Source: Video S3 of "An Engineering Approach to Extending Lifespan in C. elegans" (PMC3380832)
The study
The authors make transgenic C. elegans carrying one or several added genes chosen from ageing-related pathways, some from the worm and some from zebrafish, and measure lifespan, stress resistance, cell physiology and general health.

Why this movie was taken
It is one of three videos of aged worms; the other two show control worms at 10 and 18 days. The red label in the first frame reads "Quadruple 40 days old". The quadruple strain carries worm hsf-1 (heat shock transcription factor), worm aakg-2(sta2) (activated AMPK gamma subunit), zebrafish ucp2 (mitochondrial uncoupling protein) and zebrafish lyz (lysozyme). The methods count age in days of adulthood and keep lifespan worms at 20°C on agar with E. coli and FUDR; conditions for this video are not stated separately. Single greyscale transmitted-light view, with no fluorescence shown. Frame interval, playback speed and scale are not given; about half of the 901 frames are duplicates.

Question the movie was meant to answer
What is the mobility of a quadruple transgenic worm at this age?

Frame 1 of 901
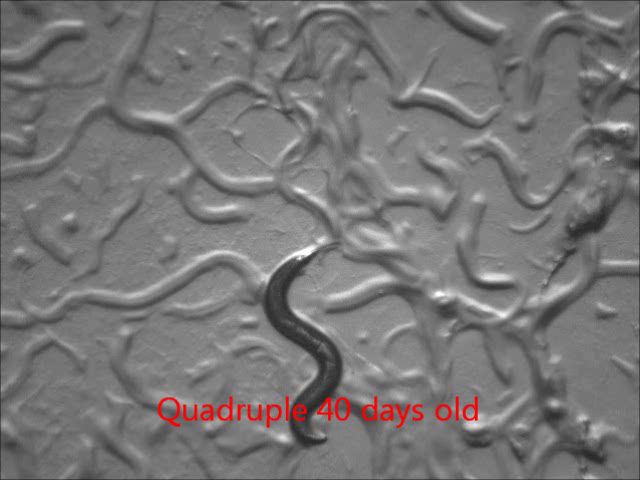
The system is the locomotor machinery of a single *C. elegans* adult. Excitatory cholinergic motor neurons contract body wall muscle on one side while GABAergic neurons relax the opposite side, and alternating dorsal and ventral bends travel along the body to push the worm over agar. The muscles work against a pressurised body and elastic cuticle, and they need calcium handling, ATP and intact sarcomeres. In wild-type worms these decline with age, muscle and neuromuscular signalling included, and few survive to day 40 at 20°C. The added genes target protein folding (hsf-1), energy sensing (aakg-2), mitochondrial coupling (ucp2) and probably bacterial defence (lyz), so movement here tests whether function lasts along with survival.

The worm now holds a smooth S-shaped posture, with bends alternating along its length, so its body is still flexed and looks turgid rather than collapsed. The finely drawn-out end is probably the tail and the blunter one the head. Its trunk is dark, mostly because the gut granules and contents block transmitted light. Winding furrows in the surrounding lawn and agar probably record earlier crawling, but not when or by which worm. Posture alone cannot show active movement, since a paralysed or dead worm can also stay bent.

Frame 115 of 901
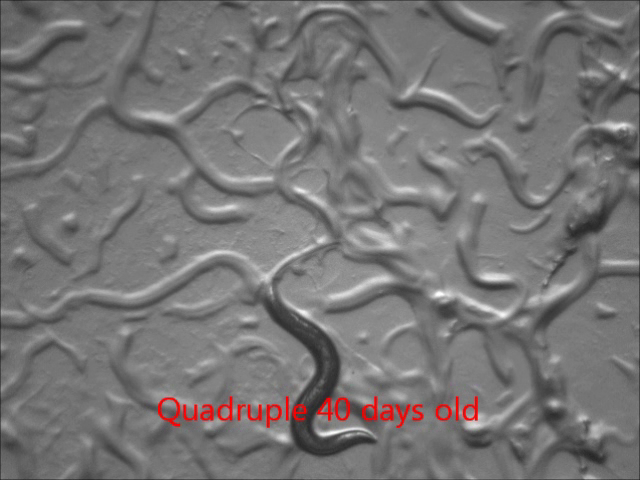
The worm is alive and crawling under its own power, advancing end-first along a sinuous path by about a sixth of its body length, fastest towards the end of the interval. Its trailing end withdraws from the upper bend while the leading end pushes out and curls into a new bend. The existing bends stay nearly fixed on the agar as the body threads through them, so the bending wave is travelling rearward along the body with little slip. That requires coordinated dorsal-ventral muscle contraction along the trunk, not just twitching at one end.

If the leading end is the head, as seems likely, this is forward crawling. In other work, B-type motor neurons drive this, and stretch feedback passes each bend to the segment behind. A reversal using A-type motor neurons is not excluded. The thin line left behind after the body withdraws suggests that part of the drawn-out "tail" noted earlier was a furrow, weakening that identification. With no frame interval given, the speed cannot be judged.

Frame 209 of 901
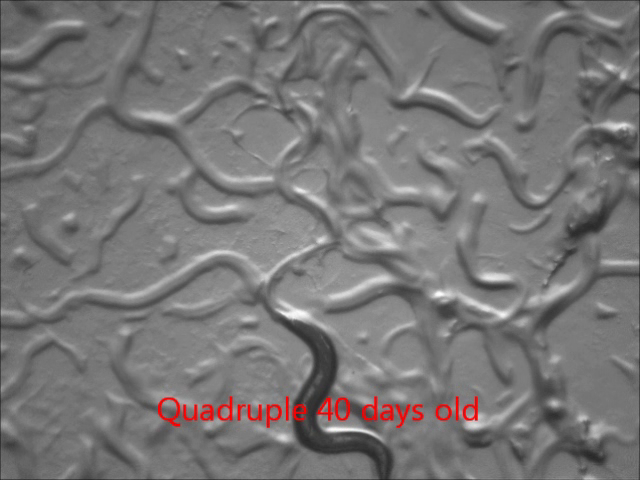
The worm keeps crawling in the same direction but slows steadily, to about a third of its pace at the start of this stretch, as its leading end begins a bend on the opposite side. The tip, which had curved one way, turns the other way and reaches the edge of the view. Body wall muscle on one side is therefore probably relaxing there as the opposing side contracts. In other work, GABAergic cross-inhibition is needed to alternate sides quickly but not during slow undulation (PMC7986531), so alternation alone does not show that this worm's inhibitory neurons are intact.

Behind the tip, the older bends stay in place on the agar while the trailing end slips out of the upper one, so the mid-body and rear muscles are still following the wave set up in front. The body gains nearly a tenth of its length, with no reversal or dragging rear visible. The fine curved line behind the worm stays put as the body leaves it, confirming that it is a furrow, not tail.

This supports preserved coordination in this one worm, but not a normal speed.

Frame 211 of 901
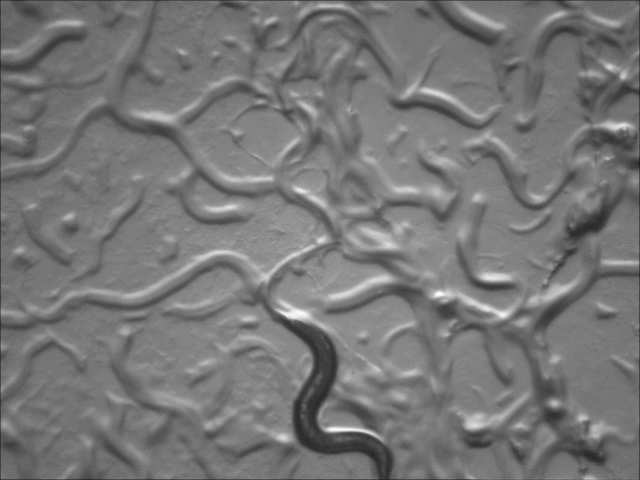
The worm's neuromuscular system shows no measurable step over this interval: its bends, its rear end and the part of the front still in view hold the same positions. With only two frames elapsed and about half the movie duplicated, this is too short to count as a pause, and it says nothing about fatigue or slowing.

The caption has gone, so the mid-body is now unobstructed. The trunk runs through its bend at nearly even width with a smooth outline, without an obvious kink or collapsed stretch. That fits a body wall still held taut by internal pressure against the cuticle, which the muscles need in order to bend it. Small bright and dark patches inside are probably gut contents and granules. Sarcomere structure cannot be seen at this magnification, so muscle preservation is still inferred from the earlier crawling, not from this view.

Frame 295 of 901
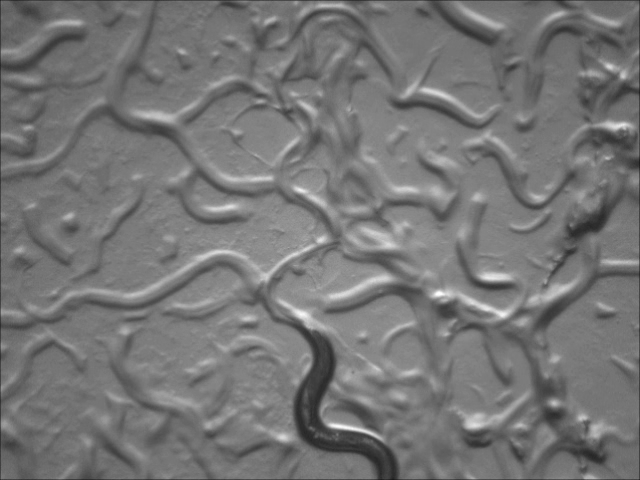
The worm is still crawling in the same direction, first at the slow pace it had already reached, then faster. The bright patches inside the trunk move forward into the lower bend while the bend itself barely shifts, so the body is still threading along its own furrow. Their advance nearly doubles about halfway through the interval, yet totals only about a twelfth of the body length, with no jerk or reversal. The trailing end slips a short way out of the upper bend to match. Segments entering and leaving each bend must therefore keep changing which side is contracted, so muscle along the visible trunk is still being recruited in sequence.

The total is close to that of the previous stretch, so the slowing did not continue. A pace that falls and then recovers fits fluctuating motor drive, including the low-activity state that healthy worms also enter on food, better than progressive muscle fatigue. The leading end is out of view, so its steering cannot be assessed.

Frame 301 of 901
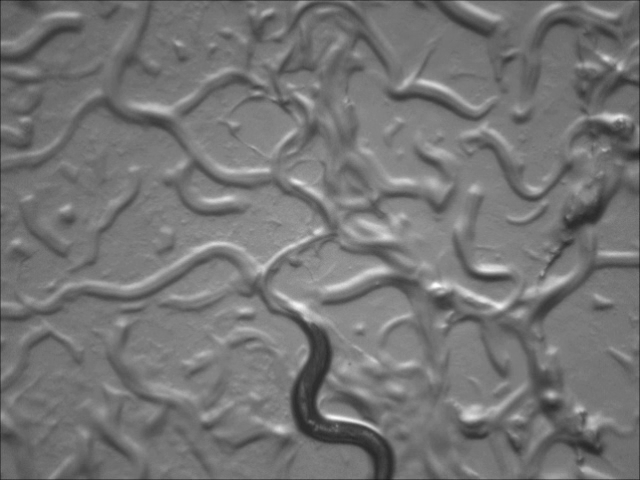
The worm creeps on at the pace it already had, gaining well under a hundredth of its body length over these six frames. Most of the visible displacement is not its own: its rear, its bends and the furrows around it all shift together, so the plate or view is being moved, probably to bring the front of the body back into sight. Measured against the furrows, the bright patches in the trunk still edge forward through the lower bend, so the wave has not stopped.

The step is too small to judge motor drive, but it gives no sign of a pause or of weakening muscle. The trunk keeps its curvature and even width, although furrow resistance, cuticle elasticity and sustained muscle tone could each help hold that shape. From here, the worm's crawling has to be judged against the agar marks, not its position in the view.

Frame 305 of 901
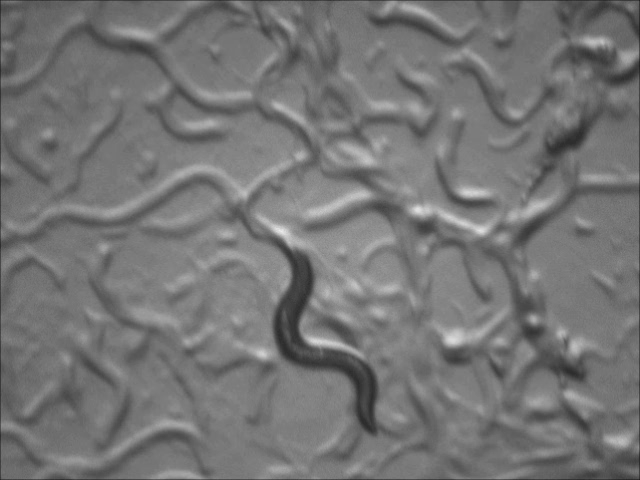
The worm is still creeping forward, by about half a hundredth of its body length over these few frames, while worm and agar shift together because the plate or view has been moved. Its trunk bends keep their places against the furrows, so the small advance is again body threading through fixed bends.

The whole body is now back in view, and its flexion continues to the leading end. The front curves one way as it comes out of the last trunk bend, and its narrow tip hooks slightly the other way. That fits a new bend forming at the front, with opposing muscle taking over as in the earlier alternation, but a single posture cannot show active contraction. No flaccid or straightened front stretch is visible.

The leading end tapers noticeably, so calling it the head remains tentative. The bright trunk patches fade as focus softens, so the fading itself says nothing about gut contents.

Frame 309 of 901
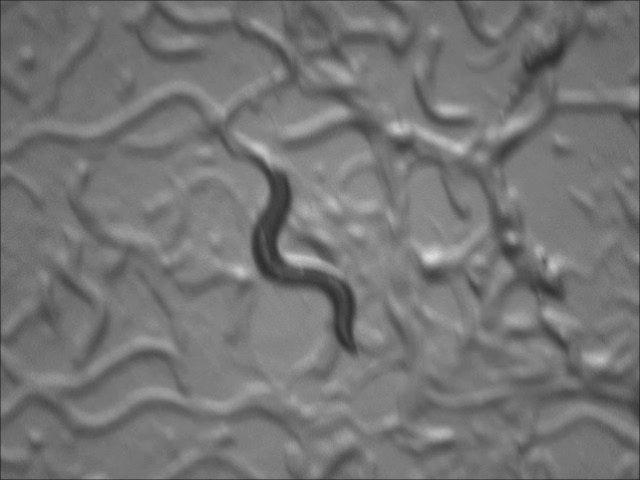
The worm probably keeps creeping forward through its bends, by about half a hundredth of its body length over these four frames. This is too little to see by eye and is less certain here because the view is out of focus. Its rear, both trunk bends and its narrow tip shift with the surrounding furrows by nearly the same amount, so the plate or view has again been moved, now exposing more agar ahead of the animal.

The slight hook at the leading tip has neither clearly deepened nor reversed. The suggestion that a new bend is forming there is therefore neither strengthened nor ruled out: dorsal and ventral muscle may be holding steady tone, or changing too slowly to register. The plate movement itself brings no visible recoil or reversal, but the interval is too short, and the stimulus too poorly defined, to treat that as a test of mechanosensory response. It adds nothing for or against age-related weakness.

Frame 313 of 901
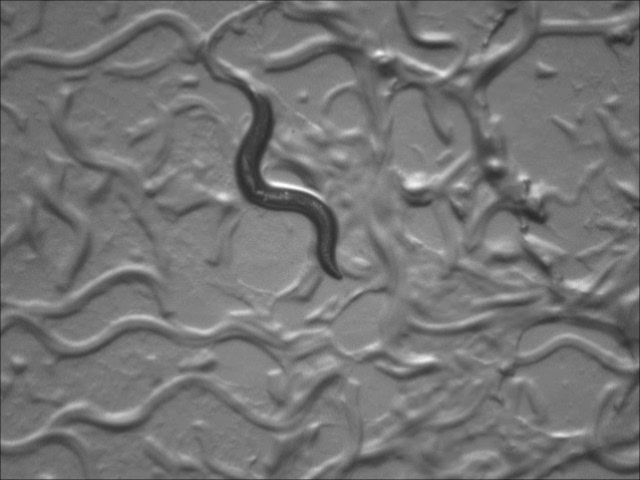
The worm is now advancing slightly faster than its earlier creep, although by only about a hundredth of its body length over these four frames while plate and worm shift together again. The bright trunk patches lie further along the lower bend than when last in sharp focus, while both bends hold their places against the furrow junctions, so the body is moving through its track rather than resting in it. The tip has edged forward with its slight hook little changed, so the motor circuit has not clearly deepened or reversed that bend.

Sharper focus brings back the fine bright patches in the mid-trunk, so their fading was optical. They probably lie in or along the intestine, as granules or lumen contents. The body wall outline is smooth and the trunk evenly filled through both bends, with no visible kink or collapse, consistent with maintained internal pressure. The leading end narrows to a short, fairly blunt tip, which modestly favours it being the head, though no pharynx is clearly resolved.

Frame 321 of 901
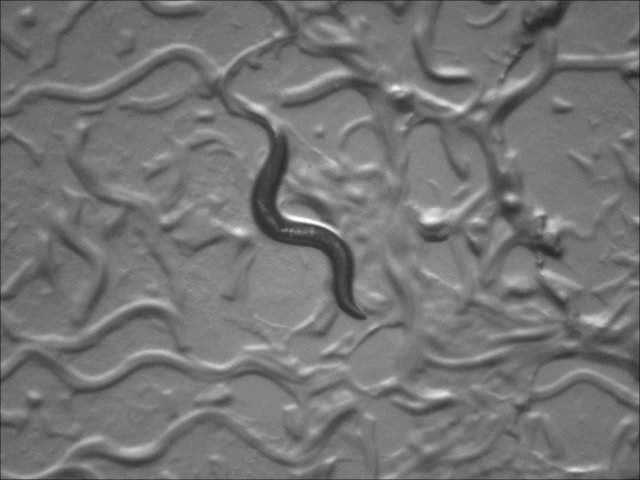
The worm speeds up sharply, to about four times its pace before the plate moved, and its motor circuit is now deepening the new bend at the leading end. Against the furrow junctions, which show that the plate has moved again, the body gains roughly a thirtieth of its length. The tip's slight hook becomes a clearer turn, already starting partway through the interval. This supports the earlier suggestion of a bend forming there: muscle on the inner side of the hook is probably contracting as the opposite side relaxes. Active steering by this end also favours its being the head.

The rest of the trunk follows. The rear slips further out of its track, and the bright gut patches move forward by about as much as the tip, while the older bends stay nearly fixed on the agar. The wave is therefore still passing rearward along the body. The surge builds while the plate is moving, so vibration may have aroused the worm, but a spontaneous rise in motor drive, or recorded images lost during the shift, could look the same.

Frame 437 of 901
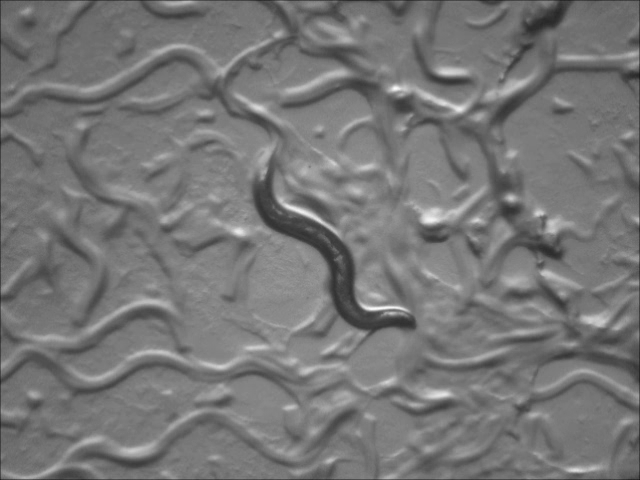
The worm continues forward, and its motor circuit completes one bend at the leading end and begins the opposite one. The hook deepens towards one side as the body advances, then the tip swings back the other way while the segment behind keeps the first curve. That handover fits muscle recruitment passing rearward along one side as the opposing side takes over at the tip. The blunt end steering into new ground further supports its being the head.

The gut patches and rear move forward too, and the net advance is roughly a sixth of the body length. About a third of it comes in the first fifth of the interval, as the surge noted before dies away; the pace then settles close to that of the creep before the plate moved. The total matches the first stretch over a similar number of frames, so there is no steady decline, though absolute speed remains unknown.

The older trunk bends become shallower and shift slightly sideways. The body is therefore not following its furrow perfectly, perhaps because muscle drive relaxes there or the lawn yields, with nothing specific to age.

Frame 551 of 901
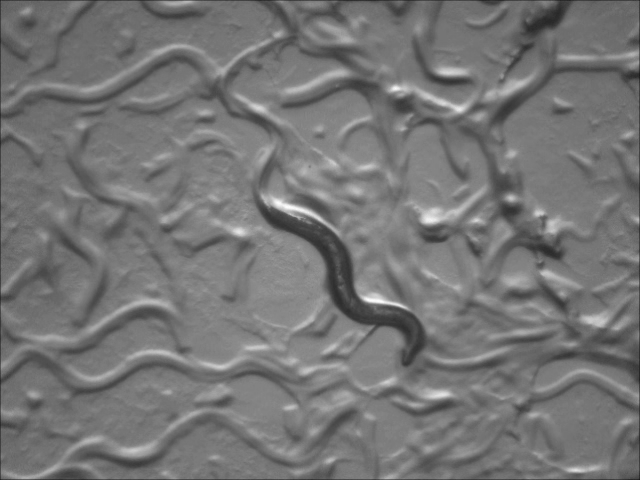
The worm is still crawling forward, and its motor circuit has carried the newest head bend through to a full curve. The leading tip turns steadily to one side, curls into a tight hook late in the interval, then partly uncurls while the segment behind keeps its curve. Muscle on the hook's inner side was probably contracting and then easing as activity passed rearward. The tip's late swing could be the start of the opposite bend or a brief exploratory head movement, and this view cannot separate them.

The gut patches move forward and the rear withdraws smoothly from the upper bend, leaving an empty furrow, so propulsion still involves the whole trunk. The advance is roughly a tenth of the body length, less than in the previous stretch, which included the surge, and without reversal or obvious stop. The front trunk bend again flattens and shifts slightly sideways, so modest slip persists. Coordination and head flexibility remain in this 40-day animal, though its speed relative to younger worms is unknown.

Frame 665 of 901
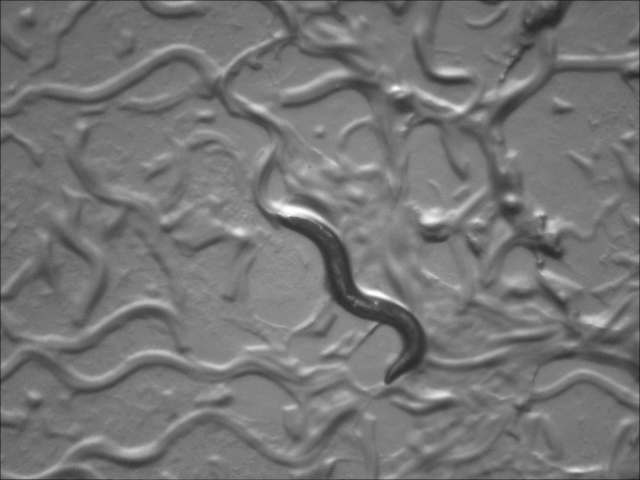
The worm is still crawling forward, but it falls to its slowest pace of the recording so far, nearly stalling in the later part of the interval before picking up again near the end. Gut patches in the mid-trunk thread through the lower bend and the rear slips along its track by roughly a fourteenth of a body length in all, against about a tenth over the previous, equally long stretch. Both trunk bends hold their places on the agar, so contraction still passes rearward with little slip and propulsion still involves the whole trunk.

At the front, the newest bend lengthens and broadens towards the same side, while the head tip makes small side-to-side adjustments without establishing an opposite curve. The late swing noted before therefore looks more like a brief head movement than a new bend. Head muscles and their motor neurons probably make these adjustments while the segment behind sustains its contraction, so the head stays active even when the trunk hardly advances.

Lower motor drive or ordinary slowing on food could explain the near-stall. Its quick recovery argues against muscle simply failing, so this is not clear evidence of age-related decline.

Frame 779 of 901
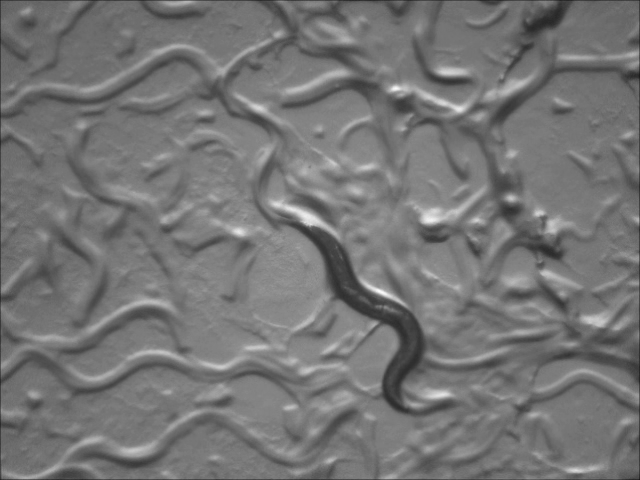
The worm is still crawling forward, and its motor circuit now establishes the opposite bend that was missing at the last check. The head swings across to the other side mainly in the first half of the interval, then extends more slowly, while the segment behind keeps the previous curve. Muscle on the new inner side is probably taking over at the head as the older contraction passes rearward, so alternation still works at this age.

The head makes this turn as it reaches an older furrow and then lines up with it. The groove may therefore be guiding the tip mechanically or through touch, and the bend need not be driven by the motor circuit alone.

The gut patches and rear advance gradually by roughly a tenth of the body length, much as in the last stretch, without reversal. The rear bend shallows as the body leaves it. Propulsion is slower per frame than earlier but not visibly failing, and absolute speed remains unknown.

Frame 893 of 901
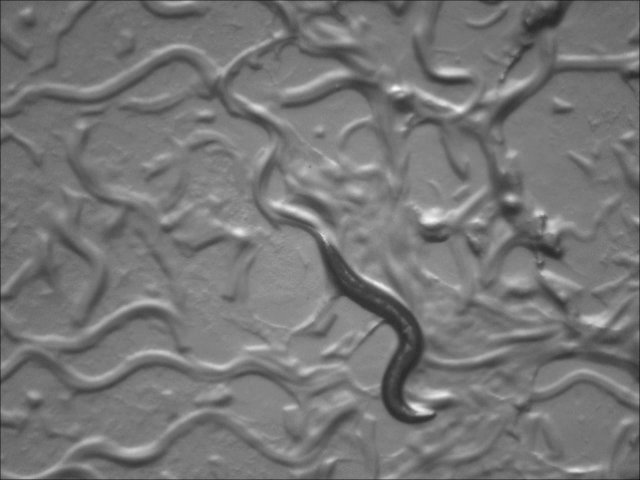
The worm is still crawling forward, and its motor circuit deepens the bend begun at the head last time. The tip first pushes outward, away from the older furrow it had lined up with, then curls steadily back toward the inside of the bend. This weakens the earlier suggestion that the groove was guiding the head: it may help start the turn, but active contraction of muscle on the inner side now better explains the curl, as the curve just behind the head is maintained.

The gut patches thread forward into the mid-body bend and the rear slips along its track, again by roughly a tenth of a body length, gradually and without reversal. The rear trunk straightens as it leaves its old curve, so the wave still reaches the back of the body. Locomotor coordination has thus lasted through nearly the whole recording in this one 40-day worm. That shows retained mobility, but not youthful speed or which added gene is responsible.

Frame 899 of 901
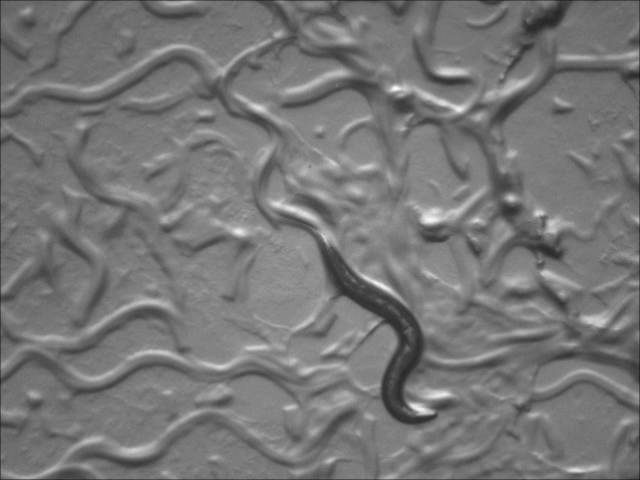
The worm takes one more small step over these last few frames, about half a hundredth of its body length, too little to see easily but in line with its recent pace. The gut patches edge forward in the mid-body bend while the bends keep their places against the furrows, so there is no sign of a pause or fatigue as the recording ends. The head bend neither clearly deepens nor relaxes, which fits either sustained muscle tone or a change too slow to register.

The recording therefore ends with the body still smoothly flexed and evenly filled, after repeated forward bends without a visible reversal. Neuromuscular coordination was still working in this one 40-day worm. The movie cannot say how typical that is of the strain, or whether hsf-1, aakg-2, ucp2, lyz or their combination preserved it.

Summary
Body wall muscle bends the worm by contracting on one side while the opposite side relaxes. Cholinergic and GABAergic motor neurons normally coordinate this, and a wave passing rearward pushes the body forward against the agar. Times are frame numbers, because no frame interval is given. The worm crawled forward throughout, never clearly stopping or reversing, and its pace rose and fell. It gained about a sixth of its body length by frame 115, began an opposite bend at its leading end while slowing to 209, and recovered partly from about 245. The plate was repositioned around 297–321. The worm sped up to about four times its earlier pace as this happened, then settled back by about 340. The head completed one bend and started the next by 437, and another was complete by 551. The slowest crawling, almost a stall, came at about 620–645. The pace then recovered, with an opposite head bend established by 779 and deepened by 893. Measured against the furrows, the body advanced about nine-tenths of its length in total. The trunk stayed smooth and evenly filled.

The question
The movie answers the question partly. This quadruple transgenic worm, labelled 40 days old, is mobile. It makes sustained forward sinusoidal movement, with the rear following the head and bends alternating from side to side. The best evidence is in frames 1–209, 313–551 and 665–893. The empty furrow behind it in 551 and 899 records the path it left.

Its absolute speed is unknown, since frame interval and scale are missing. The two control videos have the same number of frames and the same spacing of recorded images within the file. If they were also recorded at the same rate, the 10-day control crawled nearly two body lengths in that time, while the 18-day control advanced only about a seventh of its length, mostly in one short spell, with its head swinging. The 40-day quadruple worm falls between them. Each is a single worm and may have been chosen, so this cannot show how typical the difference is or which gene causes it.

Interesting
1. The worm's pace changed several-fold within the clip and always recovered, while its bends stayed well formed. Fluctuating motor drive explains this more simply than failing muscle. In wild-type worms, other work finds that transmitter release from motor neurons declines before muscle does (reviewed in PMC3895751). Confidence is low: the furrow could hold the shape. Test: track bend frequency and amplitude in many timed worms, with optogenetic activation of muscle or motor neurons.

2. A brief surge of crawling accompanied the plate movement at 297–321 and faded within about 20 frames. Vibration may have aroused the worm: in younger worms, mechanical stimuli raise locomotor activity through FLP-20 peptides from touch neurons (PMC6162336). If so, mechanosensation persists. Confidence is low. A smaller surge near frame 97 came with no plate movement, and images lost during the shift could exaggerate the speed. Test: deliver calibrated taps to aged worms, with touch-defective *mec-4* mutants as controls.

3. The rear kept pace with the head, with no dragging or paralysed stretch. Ageing worms in other studies often lose whole-body movement and then move only the head, and the 18-day control is close to that state for much of its clip. The added genes may delay that loss. Confidence is high for this worm, low for the cause. Test: score regional bending and muscle sarcomeres across single-gene and quadruple strains, matched for age and for fraction of lifespan.

